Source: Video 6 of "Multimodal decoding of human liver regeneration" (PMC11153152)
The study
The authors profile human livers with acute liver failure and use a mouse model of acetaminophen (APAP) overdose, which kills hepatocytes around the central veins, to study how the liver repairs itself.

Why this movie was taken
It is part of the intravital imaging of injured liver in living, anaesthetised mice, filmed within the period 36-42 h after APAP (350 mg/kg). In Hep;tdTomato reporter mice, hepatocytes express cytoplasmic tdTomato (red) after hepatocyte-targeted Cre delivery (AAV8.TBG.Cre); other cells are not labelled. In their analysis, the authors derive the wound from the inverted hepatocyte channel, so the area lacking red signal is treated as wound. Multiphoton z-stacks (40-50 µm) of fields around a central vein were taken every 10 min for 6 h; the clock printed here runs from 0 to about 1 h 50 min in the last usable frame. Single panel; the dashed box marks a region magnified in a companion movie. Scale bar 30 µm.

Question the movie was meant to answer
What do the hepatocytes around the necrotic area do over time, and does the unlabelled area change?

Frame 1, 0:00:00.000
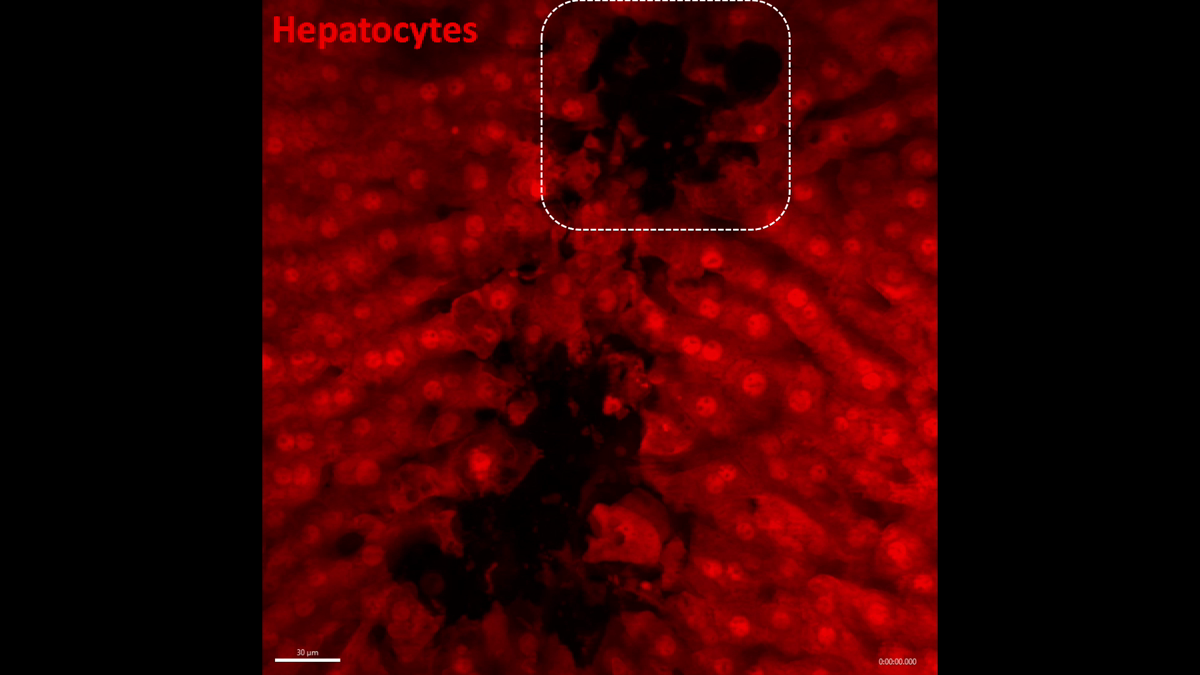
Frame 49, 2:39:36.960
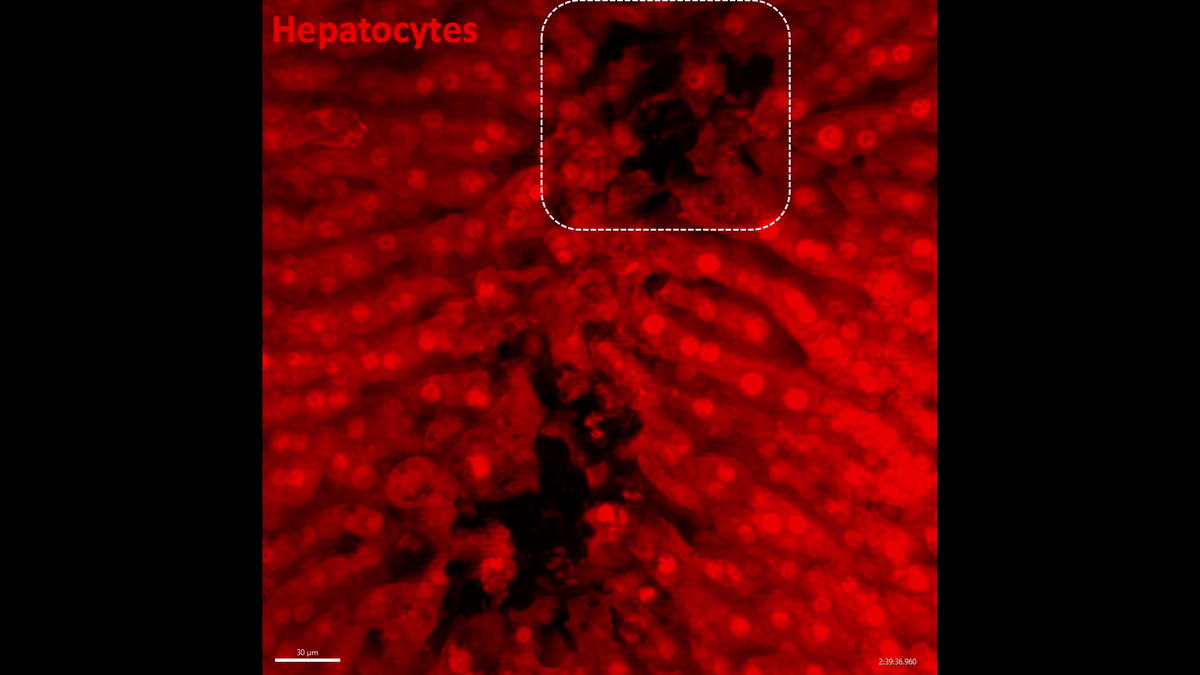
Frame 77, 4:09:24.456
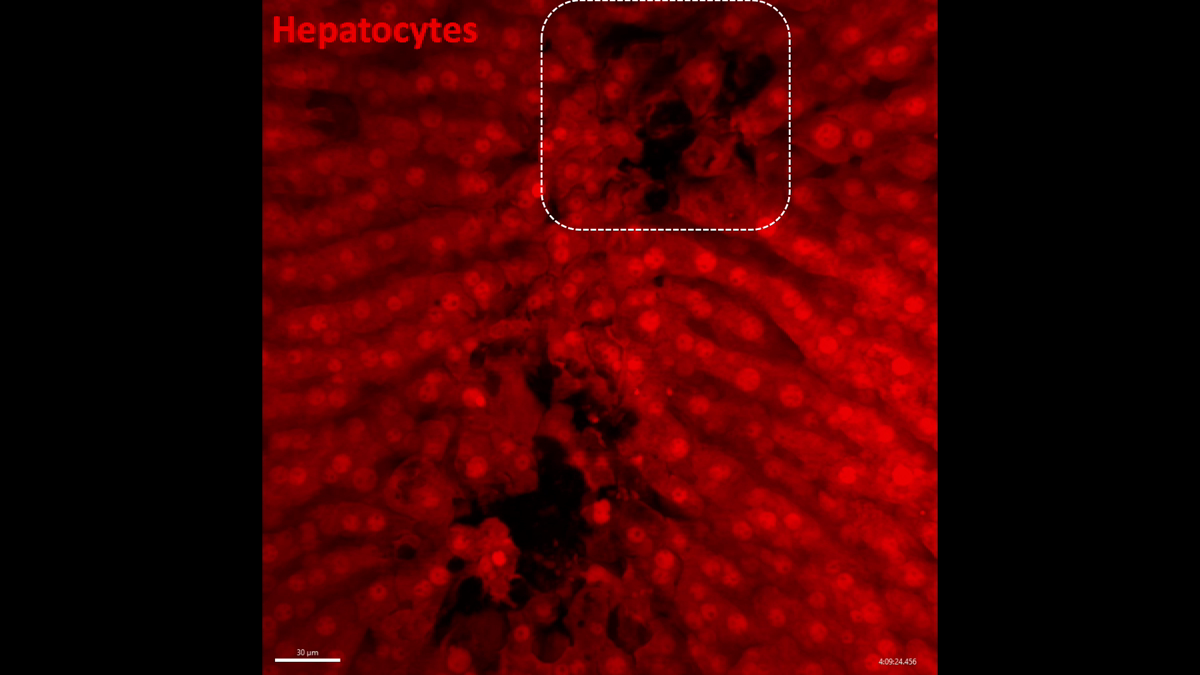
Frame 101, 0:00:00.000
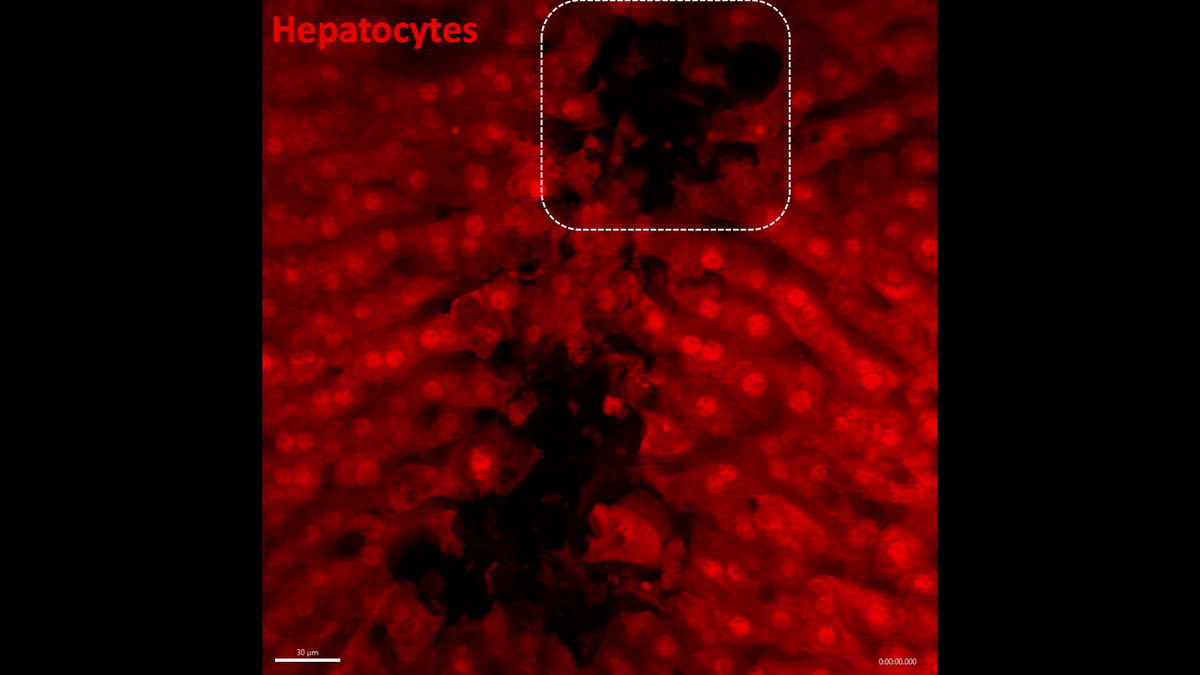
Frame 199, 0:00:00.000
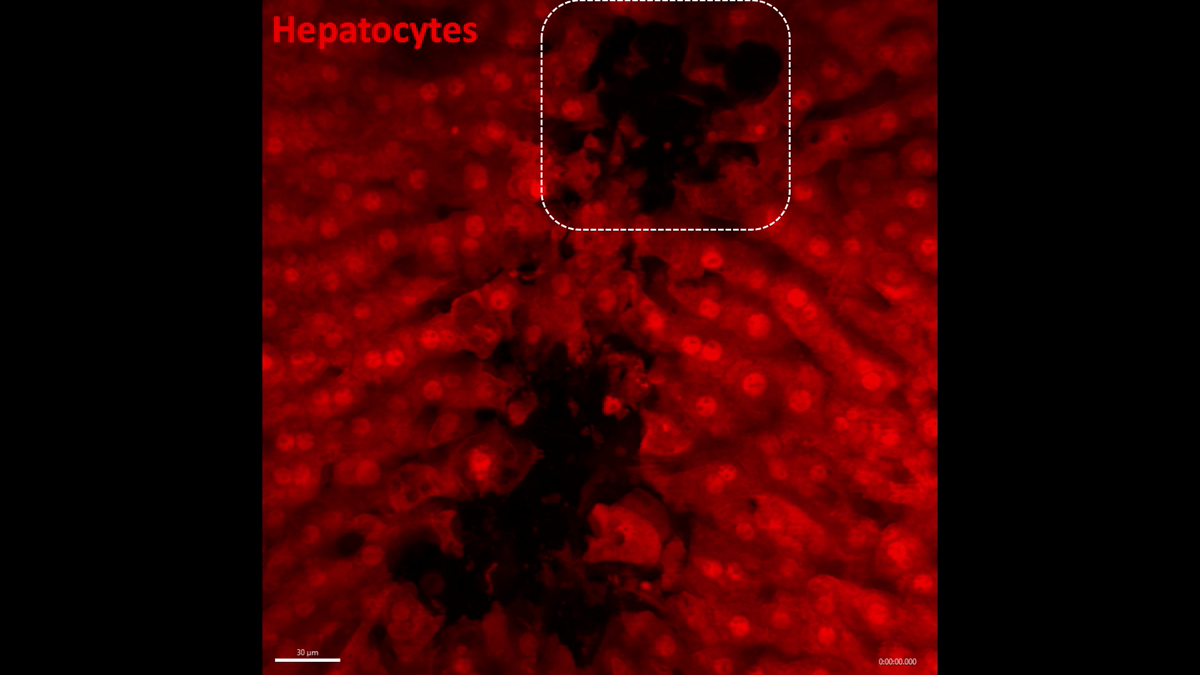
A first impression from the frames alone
Delayed, solitary loss of a hepatocyte outside the necrotic zone, preceded by about two hours of cytoplasmic remodelling. Seen: the cell draws its tdTomato into bright strands and a ragged rim from about 1 h 20 min. Between about 3 h 40 min and 3 h 50 min it loses most of its signal, leaving a sharply bounded, hepatocyte-sized space, while its neighbours stay put. Known: APAP kills hepatocytes mainly around central veins and mostly within the first day, so an isolated loss away from the wound edge at 36-42 h is not explained by the background. Inference: slow remodelling followed by abrupt emptying suggests membrane rupture at the end of a regulated injury process, or removal by an unlabelled phagocyte. Phototoxicity and a nearby second injury zone above or below the plane are also possible.

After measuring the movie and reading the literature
One remote liver cell changes, then abruptly empties
In a mouse liver repairing paracetamol damage, one liver cell more than 0.1 mm from the visible wound changed internally for over two hours and then lost most of its fluorescent content within about 20 minutes while its neighbours stayed in place; it was the only such cell found, and why it happened is unknown.

This is one cell in one field, and the tests that would settle its fate (raw depth planes, a death dye, labelled leucocytes, unimaged controls) cannot be run on the published files.

The loss of signal is real. A hepatocyte left of the upper wound, about 129 µm from the nearest resolved gap, shows an outline and dark cap from about 60 min, then a bright rim, strands and rings, and small dark holes at 200-219 min. It then empties: signal relative to its surroundings falls from 1.13 at 3:29 to 0.82 and 0.41 at 3:49, while the surroundings barely change and keep their pattern, correlation 0.92 against 0.42 in the cell. Of 1,840 patches, seven halved in 20 min, all in this cell; a second detector also found only this event. The movie is a loop of about 5 h 19 min, so repeats are not independent.

Two details of the first reading change. Loss takes two intervals, and the surroundings were not wholly undisturbed: a blurred dim patch appeared beside the cell at 20-60 min and faded.

Lytic death is the best-supported reading, at about 0.55. The same detector marks 29 events in the 24 h wounds of Videos 4 and 5, but 18 start too early to judge. Four Video 5 cells clearly stay labelled and then empty abruptly, with a fifth doing so in the last frame. That supports sudden leak. Yet most of these look smooth until they empty, and Video 4 cells mostly fade, so the long remodelling has no clear match. Nor does remodelling alone foretell loss: vacuolated cells by the lower wound keep their label.

Phagocyte entry is the most interesting rival. Neutrophils have been filmed inside apoptotic hepatocytes whose cytoplasm dwindles and vanishes; the cap and holes would fit, but so would vacuoles. Movement out of plane, and injury by light, pressure or poor perfusion, also remain open; the paper's bulk comparison of imaged and non-imaged livers cannot exclude a single cell. Signal later fills the space from the left, perhaps a neighbour extending, perhaps a change of depth.

The paper describes centrilobular necrosis and wound closure; I found no mention of isolated loss in viable tissue in the passages and figures examined. What is left as new is the place, the time and the long prelude of one cell. Death is inferred, and its mechanism and cause are untested.

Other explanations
1. Unlabelled phagocytes enter and hollow the cell (e.g. neutrophil perforocytosis). FOR: dark cap from 60 min, dark holes at 200-219 min, then emptying; this pre-history is not seen in most Video 5 cells. AGAINST: near-uniform loss within 20 min, no labelled fragments; holes may be vacuoles. About 0.2, or as a contributor to lysis.
2. Cell slips, is extruded, or focus changes in z. FOR: no depth information; early focus changes and an out-of-focus dim patch; later signal refilling the space. AGAINST: ring correlation 0.92, cell-shaped space. About 0.2.
3. A second wound above or below the plane. Cannot be excluded; the space does not spread to neighbours in 90 min. Included in the remaining uncertainty.
4. Photodamage, vacuum pressure or local perfusion failure as the CAUSE of a real death (overlaps the best explanation; perhaps 0.3). FOR: hours of multiphoton imaging under vacuum, dim patch beforehand. AGAINST: 1 event in the whole field; bulk necrotic area alike in imaged and non-imaged livers (ED Fig. 8d), which cannot exclude single cells.
5. Display step or bleaching. Rejected: the field dims at 160-170 min, before the loss; neighbours are steady during it.

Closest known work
Nearest, opened: PMC11153152 (source), Videos 4/5: hepatocytes in or beside the centrilobular wound lose their label, some abruptly, from 24 h. Left as new: one such loss more than 100 µm from any resolved gap at 36-42 h, after over two hours of visible remodelling.
PMC10511239 (opened): intravital neutrophils inside apoptotic hepatocytes in wild-type mouse liver; cytoplasm dwindles and disappears. Same: a single hepatocyte vanishes. Different: no APAP, phagocytes and Annexin V labelled; neither labelled here.
PMC6115735 (opened, searched passages): intravital confocal imaging of APAP injury; states hepatocytes may rupture; no single-cell time course in passages returned.
PMC10987646 (abstract only): NINJ1-dependent rupture in ferroptosis, a possible untested mechanism.
PMC7057271, PMC7247839 (abstracts only): cell-in-cell events in hepatocytes.

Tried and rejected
Display dimming at about 165 min as the cause (wrong time). Loop boundary or splice. Drift or global refocus (ring correlation 0.92). A second event in Video 6 (none by patch scan or event detector). The claim that both 24 h movies show the same abrupt emptying: narrowed, since viewed Video 4 cells mostly fade, and the Video 4 example first chosen dimmed and then had a gap open. The claim that remodelling predicts loss: not supported, as vacuolated cells at the lower wound keep label to 319 min. Dim patches at 20 and 60 min are not counted as cell loss: the first is blurred and recovers, the second lies near the upper wound. An earlier combined script returned no output and was rerun in parts.

